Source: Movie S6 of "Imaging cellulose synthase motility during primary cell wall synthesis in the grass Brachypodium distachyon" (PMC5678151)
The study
The authors tag cellulose synthase catalytic subunits (CESA) with a fluorescent protein in the grass B. distachyon, image them in growing seedling organs, compare them with Arabidopsis hypocotyl, and test inhibitors of microtubules, cellulose synthesis and actin.

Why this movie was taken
It is the actin-inhibitor condition. It shows mesocotyl (first stem internode) cells of a dark-grown seedling treated with 250 nM latrunculin B. The caption gives 60 min of treatment; the main text describes one day, so the duration is uncertain. The plant expresses mEGFP-BdCESA3 from a maize ubiquitin promoter in a wild-type background. The single greyscale channel is GFP: puncta at or near the plasma membrane are tagged CESA complexes; Golgi bodies and vesicles can also be labelled. Imaging used a TIRF microscope with sub-critical-angle illumination. 150 frames, 0.5 s exposure, one every 1.6 s, about 4 min in all; playback 45 times real time. No scale bar or clock is visible in the frames supplied.

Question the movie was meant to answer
How do the GFP-CESA3 puncta behave over time in mesocotyl cells treated with an actin inhibitor, compared with untreated cells?

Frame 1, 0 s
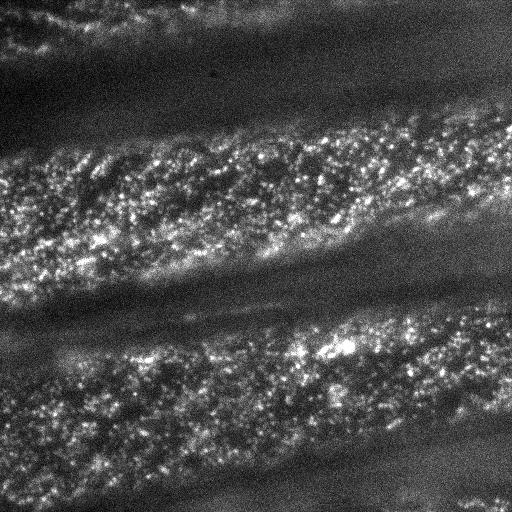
Two elongated mesocotyl cells are viewed at their outer cortex, where cellulose synthase complexes spin glucan chains into the growing wall. GFP-CESA3 marks many of these complexes as dense puncta at or near the plasma membrane; the dim strips between the puncta-rich faces are probably membrane curving away from the illuminated layer or cells lying deeper.

In other plants, Golgi bodies assemble the complexes and vesicles deliver them to the membrane. Synthesis itself is thought to push each complex along at a few hundred nanometres per minute, often on tracks set by cortical microtubules. Actin mainly moves and spreads the Golgi and vesicles. Latrunculin B binds actin monomers, so filaments shrink; the test is whether complexes keep gliding, and whether their supply stays evenly spread, without that network.

Drug treatment has already begun, so this is not an untreated baseline. The membrane remains well populated, and some puncta form short oblique rows in the upper cell, which would fit microtubule-guided tracks. Larger bright bodies, notably a clump along the upper edge of the lower cell, are probably Golgi or vesicle accumulations. In Arabidopsis, actin loss clusters Golgi, but one frame cannot show that the drug caused this clump, nor whether any complex is moving.

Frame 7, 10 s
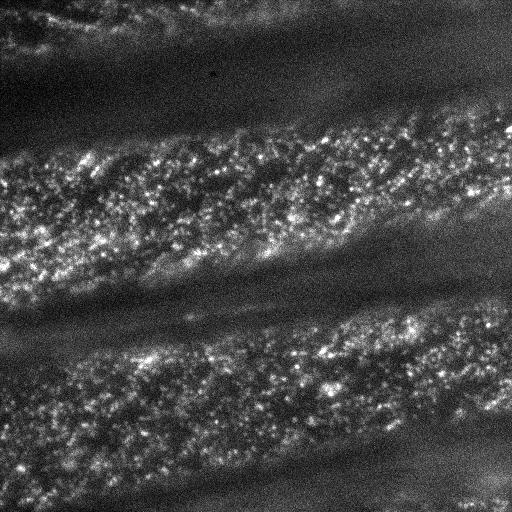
The cell's internal stores of CESA3 shift within seconds, while the complexes at the membrane stay nearly in place. In the lower cell, the bright clump along the upper edge fades mostly between 2 and 5 s, leaving smaller puncta. The body just inward of it persists, becoming more compact and shifting only slightly. Such a rapid, local loss does not fit bleaching or the slow glide of synthesising complexes; it supports Golgi or vesicle material beneath the membrane that dispersed or sank out of the illuminated layer.

So latrunculin has not frozen this compartment, and the clump was not a fixed aggregate. Residual actin filaments, cytoplasmic flow or passive drift could each move it; the frames cannot separate these.

Most membrane puncta and the oblique rows in the upper cell keep their pattern. At a few hundred nanometres per minute, a complex would advance only some tens of nanometres in 10 s, below what can be resolved, so this stillness does not show that synthesis has stopped.

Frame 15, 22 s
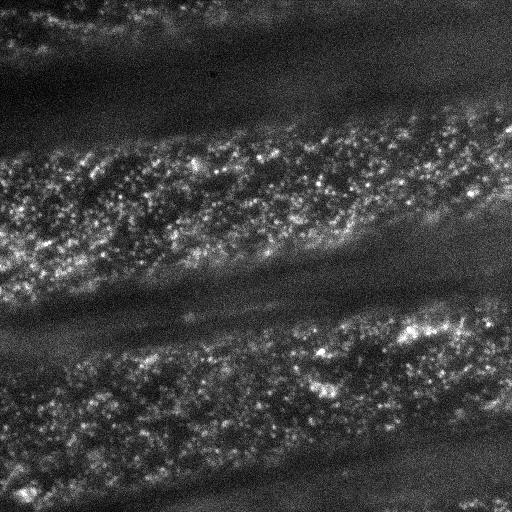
The lower cell is regrouping CESA3-bearing material beneath its membrane. Along its upper edge, a diffuse patch condenses into a bright mass by 14–16 s, then extends along the cell into a lumpy strip by 21 s, while the patch's other end thins. Material probably gathered and slid along the edge, though some may have risen into the illuminated layer.

Similar bodies surface elsewhere: one brightens near the opposite edge from about 16 s, and a smaller one appears in the upper cell by 21 s. The persistent inner body changes shape and shifts slightly. Such lumpy outlines fit clustered Golgi, and synthesis would not sweep membrane complexes together this fast. Clusters that still form and move suggest incomplete actin loss or passive cytoplasmic flow; without untreated cells, the clustering cannot be credited to latrunculin.

Many surrounding puncta and the oblique rows hold their pattern, so the membrane population is not being carried along with this deeper material. Their slow glide remains unresolved over 12 s.

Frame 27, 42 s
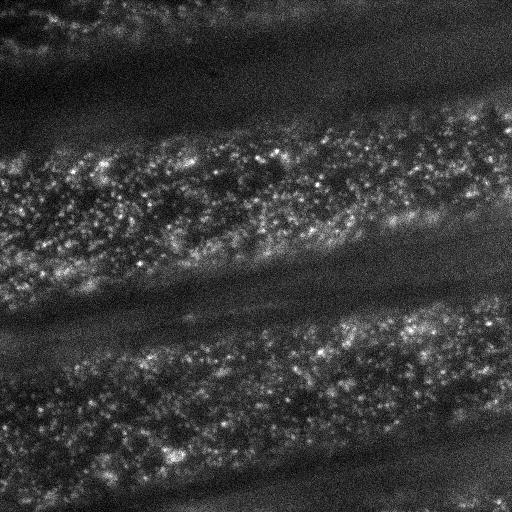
The lower cell keeps redistributing its internal CESA3 stores, and none of the large bodies proves permanent. The bright strip along its upper edge is much reduced by 26 s, leaving a compact remnant that becomes diffuse by 38 s. The long-lived inner body also fades from about 32 s, so it was not firmly anchored. Meanwhile, another body appears near the opposite edge at 24 s and lingers until about 38 s. It then shifts some seven punctum widths along the cell by 42 s, with a smaller body moving the same way.

This pause followed by a shared shift suggests Golgi clusters carried by residual streaming, although sinking and rising through the illuminated layer would explain the fading.

Several isolated membrane puncta remain in place, so the membrane is not drifting with these bodies. In the upper cell, however, a lumpy patch now obscures an oblique row near the upper edge; some of that pattern may have been submembrane material rather than complexes on microtubule tracks.

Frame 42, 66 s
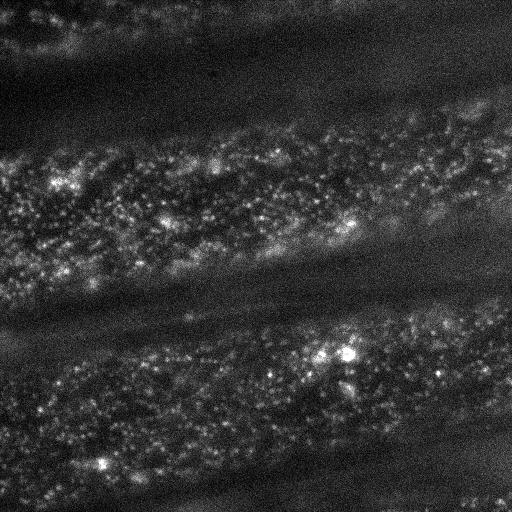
The lower cell's CESA3 stores keep moving, but unevenly. The body near its lower edge runs along the cell from 42 to about 54 s, changing shape on the way, then stops, grows diffuse and nearly fades by 61 s; a compact body shines at almost the same place at 66 s. Running and then parking favours stop-and-go transport of Golgi, probably on residual actin, over steady drift, though intermittent flow remains possible.

Near the upper edge, another patch condenses by 54–58 s, shifts slightly inward and becomes intensely bright by 66 s, beside a smaller spot that has held its place throughout. A neighbouring patch brightens, then disperses, so clustering remains reversible. The upper cell also gathers several compact bodies by 66 s; closer approach to the membrane could add to their brightness.

Isolated membrane puncta are not dragged along by the stores beneath. The body's run covers about fourteen punctum widths in 12 s, whereas a typical membrane punctum followed from the start of the movie has crept only about two-thirds of its own width in the whole minute. That slow creep is what synthesising complexes would show.

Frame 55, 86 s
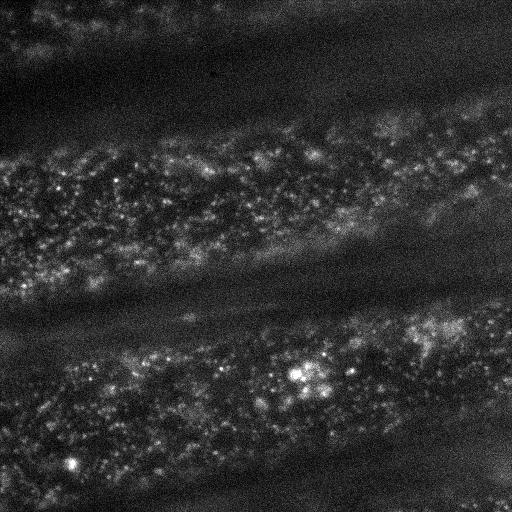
The lower cell's main CESA3 store proves to be a loose group of separate bodies. The bright bodies near its upper edge stretch into a strip by 69 s, merge into one mass by 72 s, then move inward and along the cell. By 86 s the mass opens into a cluster of rounded bodies, each larger than a membrane punctum. That is what clustered Golgi would look like, and it argues against one fused aggregate. A smaller body parked nearby until about 77 s appears to shift and join them, so neighbours do not all move together. Near the opposite edge, another body advances the same way and parks by about 80 s. Residual actin transport or local cytoplasmic flow could drive this.

The complexes in the membrane glide through all this. Over the first 80 s, tracked puncta in both cells advance about 0.65 punctum widths a minute, in equal numbers each way along a shared axis roughly 30° from the cell's long axis. Two-way motion along a common axis fits synthesis on microtubule tracks and cannot be sample drift. Puncta in untreated mesocotyl move only slightly faster; in mesocotyl given DCB, an inhibitor of cellulose synthesis, the apparent speed is about a third of the untreated one. Gliding therefore continues in latrunculin.

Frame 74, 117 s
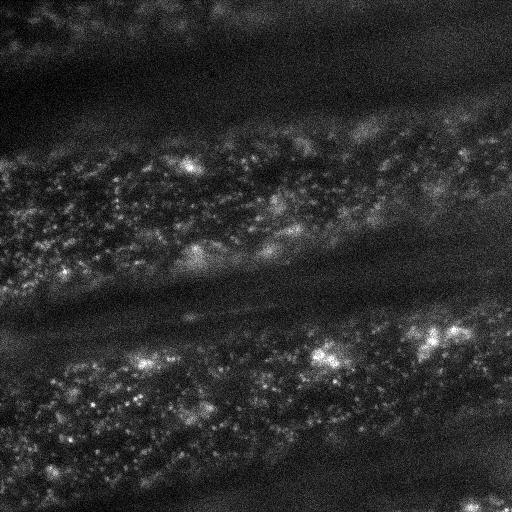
The lower cell splits its main CESA3 store and moves part of it to a new cluster. The large cluster pulls in to two adjoining bodies by 96 s, some with a dark centre like a Golgi seen face-on, and dims by 102 s. What remains then runs along the cell from about 107 s and joins a lumpy patch further along by 112 s, making a strip. Nearer the upper edge, separate material brightens from about 98 s, before the cluster disperses, and forms a new bright mass by 117 s. Loosely associated Golgi carried on residual actin, or by local flow, would part and rejoin like this.

The upper cell also holds stores: one compact body appears by 102 s and stays parked to 117 s, while diffuse patches thicken along its lower edge. Some stores are held while others move, favouring patchy residual tethering or transport over uniform flow.

The membrane puncta move only about a third of their width in this interval. A nearly transverse row in the upper cell looks like a track, but it is not: its puncta creep obliquely across the row, along the axis shared by the rest of the cell, so they are probably neighbours on separate parallel tracks. In the lower cell, a short oblique row of bright puncta appears by 112 s; these could be small CESA compartments or complexes, but delivery is not shown.

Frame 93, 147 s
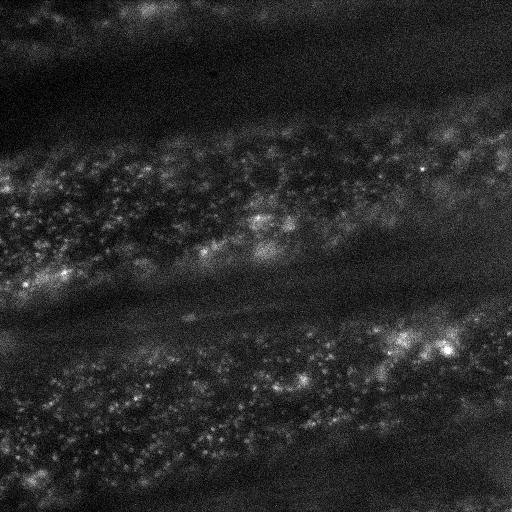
The lower cell again breaks up its CESA3 stores and partly rebuilds them. Bodies near its upper edge form a lumpy ring around a dark centre at 122 s, lost by 126 s. The ring is about five punctum widths across, twice the small ring-like bodies this cell showed at 98–106 s, so several Golgi gathered around an unlabelled organelle is likelier than one Golgi seen face-on. The neighbouring mass also breaks up by 126 s, reappears as a strip at 131 s and leaves only smaller bodies. Toward the cell's other end, patches brighten at 126–138 s, then largely vanish by 142 s, exposing an evenly punctate membrane. Such loose, short-lived clusters suggest Golgi still moving or changing depth, by residual actin transport or local flow.

The upper cell's parked body stays bright until 141 s, then is almost gone by 144 s. After some 40 s in one place, so abrupt an exit looks like release from a tether or sinking out of the illuminated layer, not bleaching. Two bodies brighten near its lower edge by 142 s and persist.

The nearly transverse row dims and loosens as its puncta creep obliquely across it. Elsewhere in the upper cell a bright punctum flashes at 128 s, returns at 131 s and then holds still to 147 s. A vesicle arriving and docking would look like this, but insertion is not shown.

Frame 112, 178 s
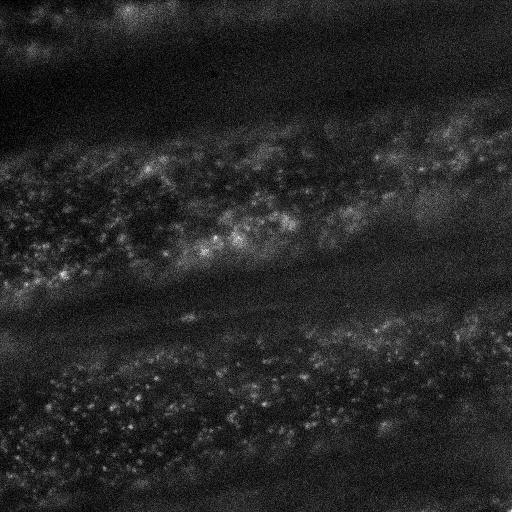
The two cells' CESA3 stores now diverge. The lower cell's large cluster near its upper edge loosens by 152–157 s, becomes diffuse, and leaves smaller bodies at 168–173 s that largely fade by 178 s, exposing a more evenly punctate cortex. The upper cell instead retains its store: two bodies and a diffuse patch near its lower edge join into a lumpy strip by 163 s and persist, while other patches gather further along the cell. Opposite changes in neighbouring cells argue against a whole-sample focus shift, and favour Golgi being regrouped locally or changing depth. Whether residual actin or passive flow does this remains open.

The bright punctum that appeared in the upper cell at 128–131 s dims by 152 s but holds its place to 178 s, while an average gliding complex would have moved about half a punctum width. It could be a docked vesicle or complexes not yet moving; dimming does not prove insertion. In Arabidopsis, vesicles carrying the complexes pause for about 80 s before the complexes glide away, and latrunculin makes abnormal pauses commoner (PMC8745698).

Tracked puncta in both cells keep gliding obliquely at nearly their earlier speed, so losing or holding a store beneath makes no visible difference to complexes already in the membrane.

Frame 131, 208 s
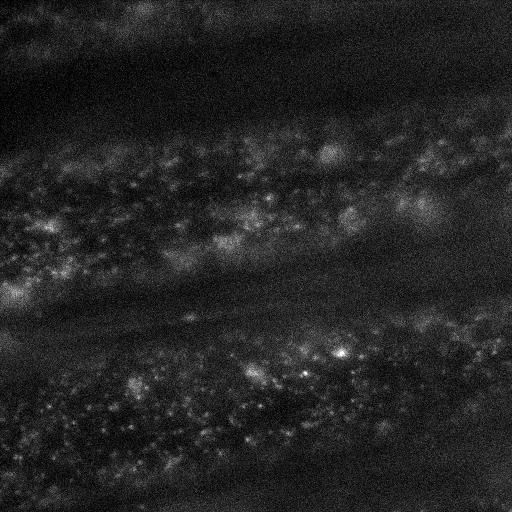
The balance between the two cells reverses, so their divergence at 178 s was temporary. The lower cell, which had just lost its large cluster, refills its cortex near the upper edge: a compact CESA3 body appears by about 184 s and is very bright by 192 s. From about 195 s it slides along the cell, some six or seven punctum widths in 8 s, and reaches a small punctum by 202 s, where it stops, spreads and fades by 208 s. A second body, further along and already faintly present by 200 s, brightens as it fades. From 200 s a neighbour comes inward from the edge, drifting slightly the opposite way along the cell. Different directions and timing within so small an area argue against one uniform flow and fit Golgi on separate residual actin tracks, though local eddies remain possible.

The small punctum brightens at about 189 s and keeps its place as the body arrives. A docked vesicle or added complexes could explain that, but insertion is not shown.

In the upper cell, the strip near the lower edge loosens by 192–198 s into separate diffuse patches, while rounded bodies gather elsewhere. An isolated spot between the cells holds still, ruling out sample drift.

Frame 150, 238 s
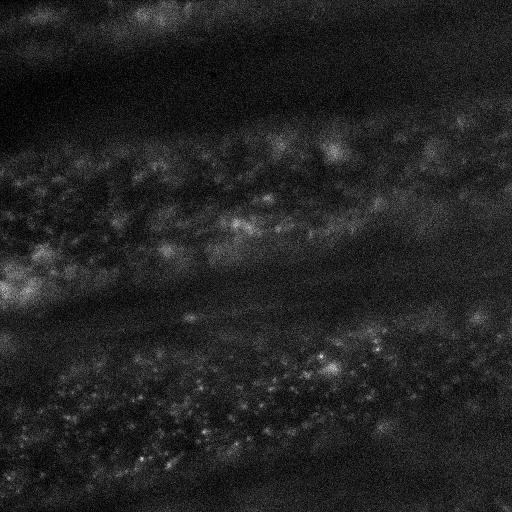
The lower cell now parks a CESA3 store it had been moving. The body that had just come inward from the upper edge settles by 210–213 s and stays almost in place to 238 s. Its brightness rises and falls, and it opens into a lumpy cluster at 234 s before shrinking. Two other bodies nearby fade by about 224 s, uncovering an evenly punctate membrane. Loosely tethered Golgi that jostle and change depth would do this.

The upper cell builds its store along its lower edge, where a diffuse patch condenses by 224 s and a multi-lobed mass grows farther along. One body near its opposite edge stays parked throughout, so holding and regrouping occur together in one cell, which suits patchy residual actin better than uniform flow.

An oblique row near the lower cell's far edge persists, fitting microtubule guidance. The complexes are still gliding: in the last 80 s tracked puncta move as fast as in the first 80 s in the lower cell and only slightly slower in the upper, where focus has softened. Shifting, parking and regrouping of the stores has not interrupted movement in the membrane within these four minutes.

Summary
Cellulose synthase complexes at the membrane build the wall, while Golgi and vesicles beneath hold and supply CESA3. After latrunculin B these two pools behaved differently. The membrane stayed populated by small puncta that glided slowly and steadily, about 0.6 punctum widths a minute, in equal numbers both ways along a shared axis roughly 30° from the cell's long axis. That is what complexes driven by synthesis along microtubules would do. Larger bodies, probably Golgi clusters, kept regrouping within seconds. In the lower cell a clump broke up within 10 s, a body ran and then parked between 42 and 66 s, and a cluster of separate rounded bodies formed by 86 s, then dimmed and sent a remnant along the cell to join another patch by 112 s. In the upper cell a body parked for some 40 s and vanished abruptly at 141–144 s. By 178 s the lower cell's later cluster had faded while the upper cell held a strip along its lower edge; by 192 s the lower cell had refilled. The punctate signal dimmed throughout, probably mainly from bleaching, and the upper cell also lost sharpness.

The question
GFP-CESA3 puncta remain dense at the cortex and keep gliding in latrunculin. Tracks lasting at least 72 s have a median speed about 84% of that in the untreated mesocotyl movie and about three and a half times the apparent speed under DCB, the cellulose-synthesis inhibitor, where most puncta stay nearly still. The speed changes little from the first 80 s to the last. No scale is given; if a punctum is a diffraction-limited spot of about 0.25 µm, the speed is roughly 150 nm a minute. The small deficit against untreated cells cannot be credited to the drug, because there is one movie of each and cells may differ.

The stores do not separate the conditions clearly. The untreated movie also shows large bodies gathering, parking and dispersing, with similar step-to-step displacement by a crude measure that would miss fast streaming. So neither the clustering nor its movement can be credited to latrunculin. Actin is unlabelled, the treatment duration is uncertain, and delivery of new complexes was not measured.

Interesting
Gliding continued while the stores beneath came and went, so complexes already in the membrane seem not to need either the stores or intact actin for minutes. Confidence is high for the gliding, moderate for its independence of actin, since actin loss was not shown. In Arabidopsis, latrunculin instead cut the tethering of CESA vesicles at the membrane by about 37% (PMC8745698). One upper-cell punctum appeared at 128–131 s and then barely moved for about 100 s, as a stalled vesicle might. Photobleaching a membrane patch and counting arrivals and pauses in treated and untreated cells would test delivery.

Neighbouring cells gathered and lost stores independently (178–208 s), and two nearby bodies in one cell moved in different directions (195–208 s). Patchy surviving actin could explain this; so could local flow. Confidence is moderate for the asynchrony, low for the cause. An actin reporter with a Golgi marker, imaged across latrunculin doses, would test it.

CESA3 bodies briefly formed a ring around a dark centre (122 s), about five punctum widths across and twice the small rings seen at 98–106 s. Single Golgi bodies labelled with GFP-CESA3 typically look ring-shaped in Arabidopsis (PMC4906169), which suits the small rings; the large one was more likely several Golgi around another organelle. Confidence is low from one brief view. Golgi and plastid markers would distinguish these.

